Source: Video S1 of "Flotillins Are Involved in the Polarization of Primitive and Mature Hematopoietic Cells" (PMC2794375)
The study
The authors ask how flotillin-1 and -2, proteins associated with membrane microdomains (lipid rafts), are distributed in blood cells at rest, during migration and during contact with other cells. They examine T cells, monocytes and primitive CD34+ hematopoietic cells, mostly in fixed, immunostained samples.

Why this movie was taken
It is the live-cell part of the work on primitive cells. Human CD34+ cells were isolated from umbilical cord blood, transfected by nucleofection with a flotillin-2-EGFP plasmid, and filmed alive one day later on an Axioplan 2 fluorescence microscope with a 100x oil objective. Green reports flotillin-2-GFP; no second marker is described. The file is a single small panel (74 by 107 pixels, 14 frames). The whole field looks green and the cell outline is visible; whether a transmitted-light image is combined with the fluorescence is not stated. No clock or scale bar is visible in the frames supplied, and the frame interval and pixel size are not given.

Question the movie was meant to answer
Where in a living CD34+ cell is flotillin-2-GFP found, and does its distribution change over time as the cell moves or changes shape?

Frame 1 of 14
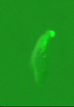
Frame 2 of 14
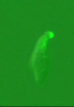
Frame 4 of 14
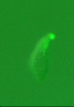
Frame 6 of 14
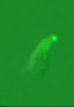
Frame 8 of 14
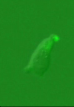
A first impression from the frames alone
Flotillin-2-GFP marks only part of the knob, leaving the adjoining lobe poorly labelled. Seen: the pale lobe beside the bright cap carries little signal in frames 1-3 and again in frames 8-14; it is blurred or hidden in frames 4-7. The pole is therefore not uniformly filled. Known: flotillins assemble into oligomers on the inner face of membranes. Inference: one knob may hold two membrane territories, or the lobe may be a newer bleb or fold that flotillin has not entered. Lobe thickness and transmitted-light relief could exaggerate the contrast, but equal labelling of both parts would be hard to hide in so many frames.

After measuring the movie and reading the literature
Raft protein caps only the tail's tip
In one living blood stem/progenitor cell, the tagged raft protein flotillin-2 forms a bright cap on the very tip of the tail and leaves the adjoining part of the tail about one-seventh as bright, much as the paper already shows in fixed cells.

What cannot be tested comes first. There is one cell, one movie, no membrane dye, no uropod marker and no clock. Whether the pale lobe is uropod membrane lacking flotillin, and what would cause such a boundary, is not shown here.

A migrating white cell drags a tail, the uropod, and flotillins gather there. The first reader saw bright flotillin-2-GFP on the outer part of the end knob and a pale lobe beside it. That is real. The movie mixes a relief image with GFP. With relief removed, the lobe has a median 15% of the cap's signal, and it is weaker than the cap in 14 of 14 frames. With no correction the ratio never exceeds 0.35; an evenly labelled knob, simulated with blur, would give about 0.9.

Several measurements limit the claim. The lobe's own signal depends on the correction: at the strongest one it exceeds the outside patch in 12 of 14 frames and the cell body in only 7 of 14. Some of it may be spill from cap and tail base. Over the movie the lobe keeps 39% of its signal, the body 41% and the cap 53%. The lobe/cap ratio declines significantly only with the stronger corrections. Bleaching, scaling and a nearly saturated early cap prevent a reading of movement.

The paper's Fig. 3 supplies the best support for two territories within a uropod. By eye, native flotillin-1 or -2 is at the uropod tip in 9 of 9 polarized fixed CD34+ cells. In all 7 cells stained for moesin, CD43 or CD44, the marker continues into uropod with little flotillin. The legend states this pattern, and also the second flotillin-2 pool at the tail base that the movie shows. Against a general split knob, only about 5 of 9 cells have a clearly one-sided cap; in about 4 the flotillin fills most or all of the terminal bead. The live pattern therefore matches some fixed cells, not all.

A fresh bleb that flotillin has not entered remains possible (about 0.12). A pale neighbour is already there in frames 1-3 and does not fill by frame 14.

The nearest result is the source paper itself, whose video legend says the domains cluster at the uropod tip. Caps at uropod tips are also published for T cells (PMC3131241) and neutrophils (PMC2671458). All seven figures are opened; none shows more of this live cell. What is left as new is that the one-sided pattern lasts through 14 frames of one overexpressing cell. It is in the source paper, and of low interest.

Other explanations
1. Thickness, defocus or relief accounts for the contrast alone: about 0.10. For: wide-field, and the lobe lies on the bright relief flank. Against: lobe/cap is at most 0.35 uncorrected, against 0.89-0.94 for a simulated evenly filled knob. A much thinner lobe was not modelled; a volume or membrane marker is needed and cannot be had from this movie.
2. The lobe is a new bleb or fold not yet entered by flotillin: about 0.12. For: outline sharpens in frames 8-14. Against: a pale neighbour is present in frames 1-3 and no filling is seen by frame 14. Lack of a clock weakens this.
3. Flotillin is leaving the lobe over time: about 0.05. For: lobe falls more than cap (39% against 53% left), and lobe/cap declines significantly if relief slope is 1.0 or more. Against: not significant at 0 or 0.77, and the unlabelled-looking body falls as much (41%); the early cap is near its ceiling.
4. Debris or a vesicle stuck to the tail: under 0.05; it stays with the tail for 14 frames.

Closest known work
Nearest: PMC2794375 (source; opened, passages and Figs 1-7): same cell type, tip cap, uropod markers extending beyond it. Differs: fixed cells, native protein.
PMC3131241 (opened, passages): T cells; flotillins 'almost exclusively in caps at the tip of the uropod', partly colocalizing with P-ERM and PSGL-1, nearly immobile by FRAP with chemokine. It also says singly expressed tagged flotillins, unlike coexpressed ones, do not colocalize in stable caps; here only flotillin-2-EGFP was transfected and it does cap, perhaps with native flotillin-1 (untested).
PMC2671458 (opened, passages): caps at the uropod tip of neutrophils.
PMC3619129 (opened, passages): T cells; flotillin-2 almost only in uropods, ezrin and moesin also diffuse.
PMC3807586, PMC3757496: search results only, not opened.
Left as new: only that the one-sided pattern lasts through 14 live frames of one CD34+ cell.

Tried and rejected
Relief as sole cause: rejected with slopes 0-1.2. Evenly labelled knob hidden by blur: rejected by simulation with an assumed size (0.89-0.94 expected, 0.35 at most observed). Cap blur as sole source of lobe signal: unlikely (mirror/cap 0.025), but the simulation shows a cap alone at 2-2.5 px blur would give 0.12-0.19 in the lobe, and spill from the tail base was not controlled, so true lobe label is uncertain. Loss of the lobe in frames 4-7: not supported. Redistribution over time: cannot be separated from bleaching or scaling; blue background jumps between about 27 and 37. My earlier statements that the lobe falls together with the cap, that it is always brighter than the body, and that all 8 Fig. 3 panels repeat the one-sided pattern were too strong and are narrowed here. The searches found nothing closer.

